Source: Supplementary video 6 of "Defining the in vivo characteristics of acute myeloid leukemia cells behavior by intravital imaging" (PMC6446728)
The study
The authors use intravital microscopy of mouse calvarium bone marrow to compare acute myeloid leukemia with Notch1-driven T-cell acute lymphoblastic leukemia (T-ALL), with and without chemotherapy, and test the CXCR4 antagonist AMD3100.

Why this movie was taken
It follows T-ALL cells in Flk1-GFP recipient mice, first at the early seeding stage (no chemotherapy), then after dexamethasone/vincristine/L-asparaginase. Red: DsRed T-ALL cells; green: Flk1-GFP+ endothelial cells; blue: Cy5-dextran inside vessels. The first blue frame is copied throughout to correct for bleaching, so blue carries no dynamics. Frames are maximum projections of 3D stacks, every 3 min, for 90 min before and up to 180 min after AMD3100 (4 mg/kg i.v.), played at 10 frames per second. Parts are shown one after another with title cards; the printed clock is in minutes. No scale given.

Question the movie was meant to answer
How do T-ALL cells and cell clusters in the marrow look over time before and after AMD3100, in each disease stage?

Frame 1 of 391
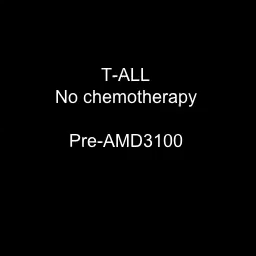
The system is the bone marrow inside the mouse skull, newly seeded by Notch1-driven T-cell leukemia. DsRed marks the leukemic lymphoblasts, Flk1-GFP marks the endothelial cells lining the sinusoids and other vessels, and dextran is injected to fill the lumen; its signal is described as a copied first frame, so it is best treated as a rough map of the vessels. In normal marrow, stromal cells, especially perivascular CXCL12-rich reticular cells, and endothelium make CXCL12. Cells carrying its receptor, CXCR4, respond through G-protein signalling that drives directed migration and strengthens integrin adhesion, so they home to the marrow and stay there. Other work shows that T-ALL cells depend on CXCR4 for survival, growth and marrow residence, with vascular endothelium an essential source of CXCL12 [PMC4671917], and that they are migratory during progression and chemotherapy [PMC5766835].

AMD3100 blocks CXCL12 binding to CXCR4 and mobilises normal blood progenitors within hours. The experiment asks whether acute blockade slows, disperses, releases or kills T-ALL cells, and whether cells that survive chemotherapy respond differently.

The opening card places the marrow at the untreated, pre-AMD3100 baseline, so CXCR4 signalling should be free of drug. No cells or vessels are shown yet, so their density, clustering and motility cannot be judged.

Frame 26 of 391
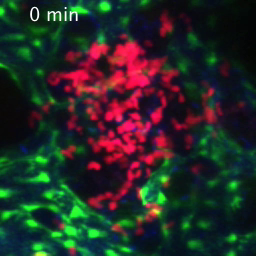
At the start of the drug-free baseline, the leukemia has already built a dense colony in this stretch of marrow. Dozens of DsRed T-ALL cells are packed into one patch, while the surrounding Flk1-GFP vascular network holds only a few. At an early seeding stage, such patchiness probably reflects local division of a few founder cells, although repeated homing to one CXCL12-rich, adhesive site would look the same.

The colony is not a solid mass: its lymphoblasts are separated by unlabelled gaps, probably host hematopoietic cells or vessel lumen, and single cells and short files extend from its edge. Many cells are bent or elongated, as crawling lymphocytes often are, but one time point cannot show movement. Some lie over or beside endothelium, including a vessel segment at the colony's margin; in a projection, this overlap does not prove contact or entry into the blood. This arrangement is the reference for judging dispersal after CXCR4 blockade.

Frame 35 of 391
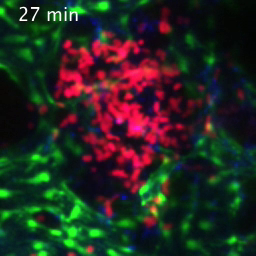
Without drug, the T-ALL cells crawl continually inside a colony that stays where it is. From one 3-min time point to the next, the lymphoblasts bend, elongate and change neighbours, while the Flk1-GFP network keeps its layout, so tissue drift cannot explain the rearrangement. The motility suggested earlier by cell shape is now supported. The speed and repeated reshaping fit actin-driven amoeboid crawling; division is too slow to reshuffle so many cells in 27 min.

The colony's margin turns over too. The file trailing from its lower edge breaks up into a short remnant, lymphoblasts fill in at the upper left, and those beside the vessel to the right thin out. These last cells may have crawled away or left the imaged depth; entry into blood is not shown.

The colony therefore persists although its members move, probably because they turn often or are locally retained by CXCL12 and adhesion. Blockade must be judged against this already restless baseline.

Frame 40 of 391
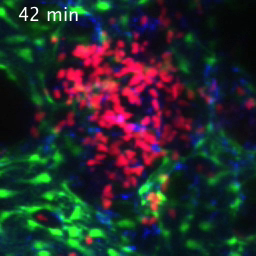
The T-ALL colony keeps reorganising without dispersing: over these 15 drug-free minutes, its lymphoblasts form brief clumps that loosen within one to three time points. The knot at its centre spreads and breaks up, while another in the upper right tightens by 33 min and then opens into separate cells. A gap across the middle, widest around 36 min, is partly refilled by 42 min. Such short-lived contacts fit crawling cells jostling in crowded marrow better than stable cell-cell adhesion, although projection can make cells at different depths look clustered.

The colony's right flank, thin earlier, is repopulated, so that thinning probably reflected local traffic or depth changes rather than lasting loss into blood.

Motility is not uniform. Lymphoblasts persist below the colony, over the endothelium at its lower margin and in a vessel-bounded space nearby, with modest reshaping. Local adhesion or confinement might hold them, but replacement by similar cells between time points cannot be excluded.

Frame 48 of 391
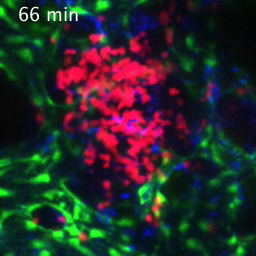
Still without drug, the T-ALL cells keep crawling and regrouping while the colony holds its place, so the restless baseline now extends past an hour. Lymphoblasts gather into denser upper and lower groups, and the gap between them reopens by 45 min and remains at 63 min before cells partly bridge it at 66 min. Because the gap recurs in roughly the same place and lies partly over dextran-marked space, a vessel or host cells may be channelling traffic around it; chance crowding is also possible.

The right flank thins again, as it did earlier before refilling, so this alone is not evidence of exit into blood.

Lymphoblasts persist beside the endothelium at the colony's lower margin, where the compact group becomes a looser file along the vessel. In the nearby vessel-bounded space, the single central cell seen at 42 min gives way to two at opposite edges by 66 min. Residence there is therefore less fixed than I suggested; relocation and arrival of new cells cannot be separated at this sampling.

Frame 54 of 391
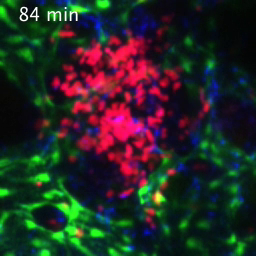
Still before AMD3100, the T-ALL cells now converge on one spot instead of just reshuffling. From 78 to 84 min, lymphoblasts in the lower group pack into a tight cluster over dextran-bright patches, fringed by short cells that look radially arranged, while the upper group loosens into more separate cells. A local chemokine or adhesive cue there could draw them in, but chance crowding or stacking at different depths would look similar. The dextran began as a diffuse haze and has condensed into bright patches over this baseline, so those patches may be leaked or engulfed dye rather than open lumen, and overlap does not show cells inside a vessel.

Around 69–72 min, lymphoblasts briefly ring unlabelled gaps that open or fill soon after, as if flowing around host cells or other obstacles. The right flank is partly repopulated again.

In the nearby vessel-bounded space, two cells hold opposite edges until 81 min, then are largely gone at 84 min. A pause of at least 15 minutes followed by rapid departure, or a shift in depth, fits stop-and-go crawling. The file beside the lower-margin endothelium persists.

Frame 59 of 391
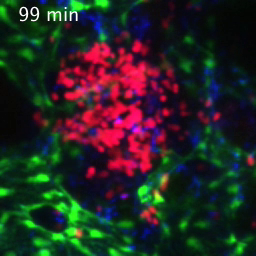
The T-ALL cells undo their convergence within minutes, so the tight cluster at 84 min was a passing encounter rather than a stable aggregate. By 90 min its lymphoblasts have opened into strands around small gaps, some over dextran-marked space, and by 96 min they are more scattered. By 99 min they regroup into broader patches and fill the lower left flank. A lasting chemokine or adhesive focus is now less likely; brief attraction or crowding in crawling traffic fits better.

Cells bridging the colony to the lower-margin endothelium thin out by 99 min, while others persist along that vessel and bunch below it. Signal reappears at the edge of the nearby vessel-bounded space from 87 min, so my "rapid departure" was too firm; a depth change is equally plausible.

The clock has passed the nominal 90-min baseline without an injection card, so drug status is uncertain. Either way, the colony shows no net dispersal, and its motility looks much as before.

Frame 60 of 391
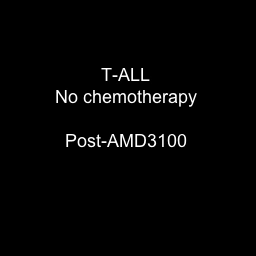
The untreated marrow now passes from its drug-free state into CXCR4 blockade: the card announces the post-AMD3100 part, but no cells are visible yet. It also settles the doubt in my last note. The lymphoblasts through 99 min belonged to the baseline, so their clustering and loosening there occurred without the drug.

AMD3100 given intravenously should reach the perfused marrow within minutes and occupy CXCR4, cutting the CXCL12-driven Gi signalling that guides migration and supports integrin adhesion. If that signal retains the T-ALL cells, the colony should thin steadily, beyond the passing gaps and flank losses already seen. If it mainly drives crawling, cells should round up and change neighbours more slowly while staying put. If other chemokines, adhesion molecules or crowding suffice, the restless colony should persist. Falling cell number alone would not prove entry into blood, since cells can also leave the imaged depth.

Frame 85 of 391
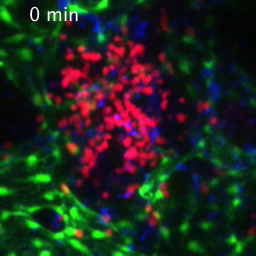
At the first time point after AMD3100, the T-ALL colony is still in place but already thinner. DsRed lymphoblasts fill the same stretch of marrow, with a dense centre, internal gaps and scattered outliers on the right flank, yet they cover about a quarter less area than at the end of the baseline, below anything seen there, while the Flk1-GFP endothelium is about as bright as before. Cells may have left, shrunk or died during the unrecorded gap around injection, or the imaged depth may have shifted slightly. The clock's new zero therefore need not be the start of the response, because the delay since injection is not shown.

Many lymphoblasts are short or rounded, but others are elongated and packed into an oblique file beside a gap and dextran-bright patches. Cells also remain beside the lower-margin endothelium. These mixed shapes are compatible with continued crawling, but one time point shows neither motility nor adhesion. This becomes the post-drug starting point, against which further thinning or slower neighbour exchange can be judged.

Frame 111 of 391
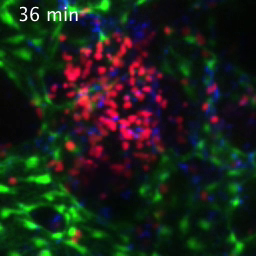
The T-ALL cells still crawl after AMD3100, but they exchange places more slowly than before. The oblique file breaks up by 12 min into a branched cluster, becomes a band at 24 min, and by 36 min lymphoblasts ring a dextran-bright patch, yet successive time points now look more alike (correlation about 0.89, against about 0.82 throughout the baseline). CXCR4 may therefore supply part of the drive without being the only motor. A general effect of injection and resettling could do the same: AML cells in the authors' parallel recording also start slowly after the drug. Several cells lie along the vessel to the right by 36 min, but entry into blood is not shown.

The colony keeps thinning, in its upper half as well as below. Its lower part fades sharply by 36 min together with the lower-margin endothelium, so a shift in depth explains much of that part.

The authors mark one cell death at 12 min: a small, round lymphoblast below the colony that stays put from 0 min, then dims. Apoptosis is plausible, but I see no clear fragmentation, and one death cannot be attributed to the drug.

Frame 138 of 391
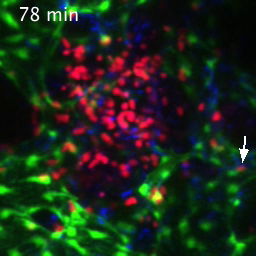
About an hour after the post-drug clock starts, the T-ALL colony still regroups in the same marrow but has lost much of its mass. Central lymphoblasts gather into a star-shaped cluster at 48 min, compact at 54 min, then loosen until separate cells surround a curled group at 78 min. Baseline gaps opened and refilled at constant coverage; now coverage falls steadily, to about half its pre-drug level by 78 min, while the endothelium stays bright. Death, departure or shrinkage must contribute.

Lymphoblasts and endothelium reappear together along the lower margin from 51–54 min, supporting a depth shift as the cause of the sudden fading there. One cell or pair overlapping endothelium at the lower left stays put while reshaping; integrin adhesion could hold it, as could uptake of DsRed material by a resident cell.

The authors mark another death at 54 min, among small DsRed bodies at the lower-right margin; these fit apoptotic fragments, but drug causation remains unproven. Their arrows follow one lymphoblast from 60 to 75 min as it crawls from the colony's flank along the left-hand vessel to the edge of the field, and from 75 min another beside endothelium at the right. Such travel along vessels could precede exit, but a projection does not show entry into blood.

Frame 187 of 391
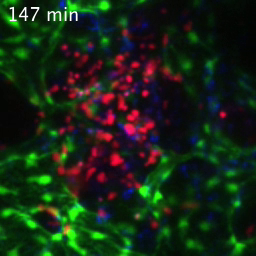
The T-ALL colony now shows probable cell loss by death, heaviest in its upper half, while its lower half keeps crawling. Larger lymphoblasts in the upper half give way to small, rounded, separate DsRed bodies, and DsRed coverage there falls by about a third in this interval, against about a fifth below. The authors mark death at the upper left at 114 min and in the neighbouring upper region at 123 min, and small bodies remain at 147 min. Shrinkage and fragmentation fit apoptosis, though rounded living cells or cells partly out of depth could look similar.

Lower and central lymphoblasts remain larger, irregular or clumped and still change neighbours. Lost CXCR4 survival signalling, local stress or light damage could each contribute. In the authors' AML recording of equal length, untreated clusters kept their coverage after AMD3100, so imaging alone does not inevitably shrink a cluster; without untreated T-ALL controls, the drug still cannot be singled out.

The arrowed lymphoblast at the right passes over a line of endothelium between 78 and 87 min, crawling rather than flowing. DsRed overlapping endothelium at the lower-right margin at 78 min is gone by 102 min, while the Flk1-GFP cells remain; that lymphoblast moved away, died or changed depth.

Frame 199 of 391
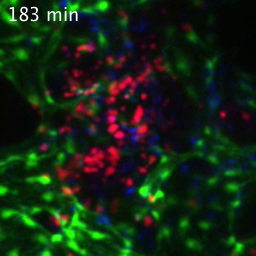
Three hours after the post-drug clock starts, what is left of the T-ALL colony holds the same site and its surviving lymphoblasts still rearrange, but well over half of its DsRed coverage at 0 min has gone. The upper half has lost most. The endothelial network keeps its layout and brightness, so depth change or general dimming cannot explain a decline of this size.

Central lymphoblasts crowd together at 159 min, then separate around an opening gap by 171–183 min, while a loose lower band gathers into a compact cluster. Regrouping this late argues against a general loss of motility. Yet several plump central cells beside the gap barely shift from about 171 min, so crawling may be pausing locally.

Many small DsRed bodies in the upper left fade or disappear by 183 min, and a few others, including one beside the central cells, stay nearly fixed as larger neighbours move. Both fit apoptotic remnants being cleared, probably by macrophages. The hazy DsRed patch at the lower left could be a phagocyte holding debris or simply out-of-focus cells.

Death is the best-supported cause of the shrinkage; departure, which would leave no remnant, could add to it but cannot be measured here.

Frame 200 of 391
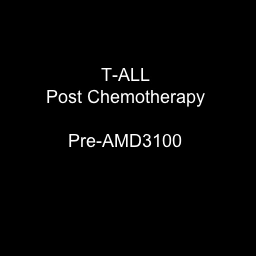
The system now switches to leukemia that has already been through chemotherapy, again before AMD3100, though the card shows no cells yet. This is a separate recording, so it does not continue the fate of the colony last seen at 183 min.

The three drugs kill by different routes: dexamethasone drives apoptosis in lymphoid cells through the glucocorticoid receptor, vincristine blocks spindle microtubules in dividing cells, and L-asparaginase starves lymphoblasts of asparagine. Survivors should therefore be fewer and selected for resistance, slow division or chance escape. In other intravital work on T-ALL, chemoresistant cells stayed motile, even faster than before treatment, rather than sheltering in a fixed niche.

If that holds here, scattered lymphoblasts should crawl without lasting attachment to Flk1-GFP endothelium; a protective niche predicts stationary cells held at particular sites. Chemotherapy can also injure marrow vessels, so altered endothelium could itself change cell behaviour. This drug-free stretch must set its own baseline for judging CXCR4 blockade.

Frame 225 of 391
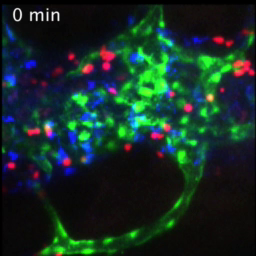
After chemotherapy, the T-ALL cells form a sparse, scattered population instead of a packed colony. A few dozen DsRed lymphoblasts lie singly or in pairs, with small groups beside endothelium at the upper left and right. That fits drug killing of most cells, but this is another field and probably another mouse, so the difference does not measure killing. Many survivors are round or oval and few are drawn out, which could mean paused crawling, drug-stressed cells or simply the moment sampled. Some sit by Flk1-GFP vessels, others away from them, giving no clear sign of one shared perivascular niche.

The central endothelium is a tangle of bright, plump, partly separate profiles, while the curved vessel around the dark space, probably bone, keeps continuous walls. Chemotherapy injury or regrowth could explain the tangle, as could normal sinusoids stacked in projection. Dextran is clumpy and largely absent from that curved vessel, so here it is a poor lumen map; phagocyte uptake is possible.

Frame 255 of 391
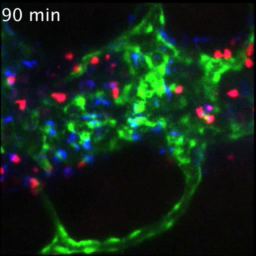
The T-ALL cells that survived chemotherapy are highly motile before any CXCR4 blockade, so the round shapes at 0 min did not mean paused or disabled cells. Only about a quarter of the bodies lie where one lay 3 min earlier, while the Flk1-GFP network keeps its layout. The small group beside the upper-right endothelium is gone by 15 min, and lymphoblasts later appear in new singles and pairs elsewhere. Cell shape alternates between round and drawn-out, as in stop-and-go amoeboid crawling. Coverage stays similarly sparse, without net build-up or clearance.

Cells often pass along endothelium but rarely hold one site, which argues against a fixed perivascular shelter for most of them. A small, round DsRed body over dextran signal is an exception, staying near the same place from about 30 to 90 min as two lymphoblasts come to lie beside it. It could be an adherent cell or, speculatively, a phagocyte with leukemic debris.

Some cells are probably dying already. In the upper marrow, a lobed body at 42–48 min becomes two small round bodies that stay almost in place, and the lower one shrinks and dims toward 90 min. This fits apoptosis before AMD3100, probably from chemotherapy.

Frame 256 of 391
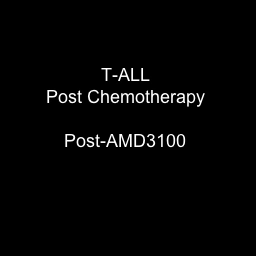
The chemotherapy-treated marrow now passes into CXCR4 blockade; the card shows no cells, so no response can be judged yet. The drug-free stretch ended at 90 min with T-ALL survivors still scattered as singles and pairs, some beside Flk1-GFP endothelium and others away from it, and this is the reference for what follows.

Sparse cells make a different test from the packed colony. With few leukemic neighbours, crowding among lymphoblasts can hardly hold survivors in place, so any dependence on CXCL12 for retention should show more clearly. If CXCR4 retains them or keeps them alive, their number should fall and stay low, as coverage did in the untreated colony; if it mainly guides or drives crawling, they should wander differently or slow and round up. If other chemokines or adhesion molecules suffice, little should change. With so few cells, however, ordinary traffic through the imaged depth could mimic loss, some cells seemed to be dying before the drug, and chemotherapy may have altered both CXCR4 on survivors and CXCL12 supply by stroma.

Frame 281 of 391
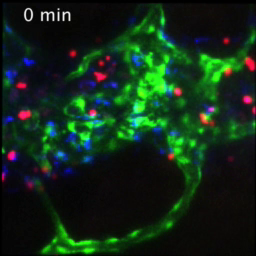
At the clock's new zero after AMD3100, the chemotherapy survivors are still in this marrow. About twenty distinct DsRed bodies lie scattered as singles, pairs and loose groups, slightly sparser than in most of the drug-free stretch. Blockade has caused no wholesale early clearance, but the delay since injection is not shown, so retention remains untested.

Many cells are compact and round, while a few are oval or angular. Lost CXCR4-driven polarity could round them up, yet the drug-free cells were also mostly round at their first time point and then proved motile, so shape alone says little. Some lymphoblasts touch or overlap Flk1-GFP endothelium and others lie away from it, again without one shared niche. In the upper marrow, small round bodies lie close to where bodies were shrinking before the drug, so some counted here are probably remnants already.

Near the right-hand endothelium, a small DsRed body overlapping dextran sits beside a larger curved cell and a fragment-like piece. This is probably the long-lived body from the baseline with its neighbours, and an adherent cell or a phagocyte holding debris both remain possible. The endothelial network keeps its layout, giving a stable reference for later movement.

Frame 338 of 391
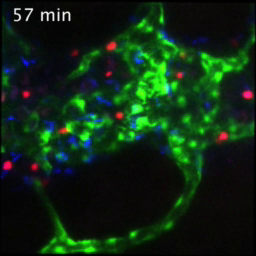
The chemotherapy survivors first come almost to a halt, then crawl again and thin out. From 0 to 6 min most larger DsRed cells barely shift, where in the drug-free stretch most moved clearly between time points; by about 21–27 min movement is back in the baseline range. CXCR4 blockade could stall them briefly, but so could handling or cooling around the injection.

Distinct DsRed bodies fall from about twenty to eleven by 42 min, mostly as motility returns, then hold through 57 min. Release fits, but death and traffic through depth or the field's edges contribute or could mimic it; none is seen entering blood.

Death explains part of the loss. Small bodies present at 0 min, with pieces that replace the angular body beside them, form the string the authors mark at 6 min, dwindling to one or two by 48 min: convincing fragmentation, though shrinking bodies lay there before the drug, so chemotherapy is a likely cause. The cells marked at 51 and 54 min are small and round but still intact at 57 min.

A lymphoblast on the right-hand lower vessel pauses, elongates at 54 min and advances along the endothelium. The long-lived body over dextran dims away by 21 min, while another round cell farther right stays, perhaps adherent.

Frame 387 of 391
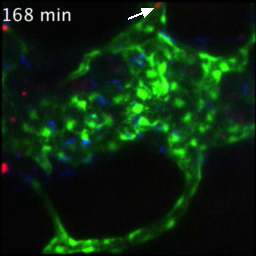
The chemotherapy survivors now nearly vanish from this marrow, but late. About a dozen DsRed bodies persist to about 100 min, eight or nine remain near 120 min, and most of those go between 135 and 144 min. By 168 min only three obvious cells remain, all at the field's edges, plus a few dim specks. The endothelial network keeps its place and brightness, so a focus shift or general signal loss is unlikely to explain this fully.

Several losses are cells travelling out along vessels. The authors' arrows follow a lymphoblast crawling through the central endothelium from 66 to 75 min, another that reaches the right-hand vessel and follows it to the field's edge by 111 min, and a third that runs along the upper vessel to the field's top by 168 min. Their step-by-step progress is crawling, not free flow; whether they are inside or outside the lumen cannot be told. Loss of CXCR4 retention could contribute.

Death is clearer for others. The two bodies marked at 99 min shrink and fade to specks by 168 min, the upper one fixed since 57 min, which fits apoptosis and clearance. A small body on the right-hand vessel dims similarly. Chemotherapy, blockade or both could be responsible.

The "perhaps adherent" round cell on the right is gone by 81 min, so lasting adhesion is not supported.

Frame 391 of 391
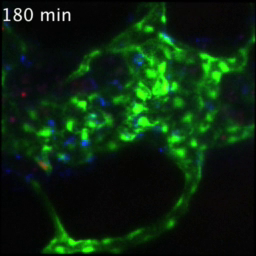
The last chemotherapy survivors leave or fade from this marrow, yet the site still receives at least one more. The arrowed lymphoblast, which had been advancing along the upper vessel to the edge of the field, is gone by 171 min, so it most simply crawled out of view along that vessel; whether it was inside the lumen is not shown. The one at the lower left edge shifts along the border and is gone by 174 min, while the upper left one dwindles to a trace. Such fast losses at the edges fit crawling out of the imaged volume better than death.

At 174 min a DsRed cell appears over a Flk1-GFP vessel segment, shifts along it by 177 min, then holds an elongated shape to 180 min. Attachment and crawling are probable, though overlap cannot tell inside from outside the vessel. Two small DsRed bodies stay fixed, as remnants would.

Three hours of recording after AMD3100 thus leave the untreated colony at well under half of its pre-drug coverage and the sparse survivors almost absent. CXCR4 dependence for survival and retention could explain both, as could ordinary turnover, chemotherapy damage and light stress.

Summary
T-ALL lymphoblasts crawl through bone marrow whose stroma and endothelium, from other work, supply CXCL12, a survival, retention and guidance signal read by CXCR4 [PMC4671917]. In the untreated field, a dense colony kept its place and DsRed coverage from 0 to 99 min while its cells changed shape and neighbours between 3-min time points. They converged into a tight cluster at 84 min that loosened by 90–96 min. After AMD3100, coverage was about a quarter lower at 0 min, about half the baseline by 78 min and about a third by 183 min. Neighbour exchange slowed over the first 36 min but never stopped. Small, rounded DsRed bodies filled the upper half, with deaths marked at 12, 54, 114 and 123 min.

After chemotherapy, another field held a sparse, motile population throughout its 90-min baseline, with a few probable remnants. After AMD3100, cells nearly halted for the first minutes, then resumed crawling. DsRed bodies fell from about twenty to eleven by 42 min, to eight or nine near 120 min and to three obvious cells at 168 min. Some travelled along vessels to the field's edge; others fragmented or faded. Both endothelial networks kept their layout.

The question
The movie answers this largely for appearance. Before AMD3100, untreated T-ALL cells form a crowded, restless colony of steady size (frames 26–59), while chemotherapy survivors are scattered and motile (225–255). After AMD3100, the colony shrinks by more than half with probable regional death (85–199), and survivors become almost absent between 120 and 180 min (338–391). Motility is reduced early in both fields but not abolished. Cause is unresolved: there is one field per stage and no time-matched vehicle control, no entry into blood is demonstrated, and death, depth changes and departure overlap. In the authors' AML recording of equal length, untreated clusters kept their coverage, so imaging alone does not inevitably shrink them.

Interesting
First, movement slows at the start of both post-AMD3100 series and recovers in the sparse field within about half an hour. The slowing is clear; its cause is not. AML cells also start slowly, so injection or cooling could do it as well as CXCR4 blockade. A vehicle injection with temperature logging and 3D tracking would separate these.

Second, cell loss in the colony is heaviest in its upper half while lower cells still crawl. Local loss of survival signals, poor perfusion or light damage could contribute. I am confident of the shrinkage, moderately of death as its main cause. A live caspase-3 reporter, a perfusion marker and an untreated T-ALL series of equal length would test this.

Third, in the chemotherapy field a lobed body becomes two small, almost stationary bodies from about 48 min of the drug-free stretch, close to where the authors later mark death. Some death credited to AMD3100 may therefore have begun with chemotherapy; my confidence is moderate. A death reporter imaged continuously through the injection would decide.

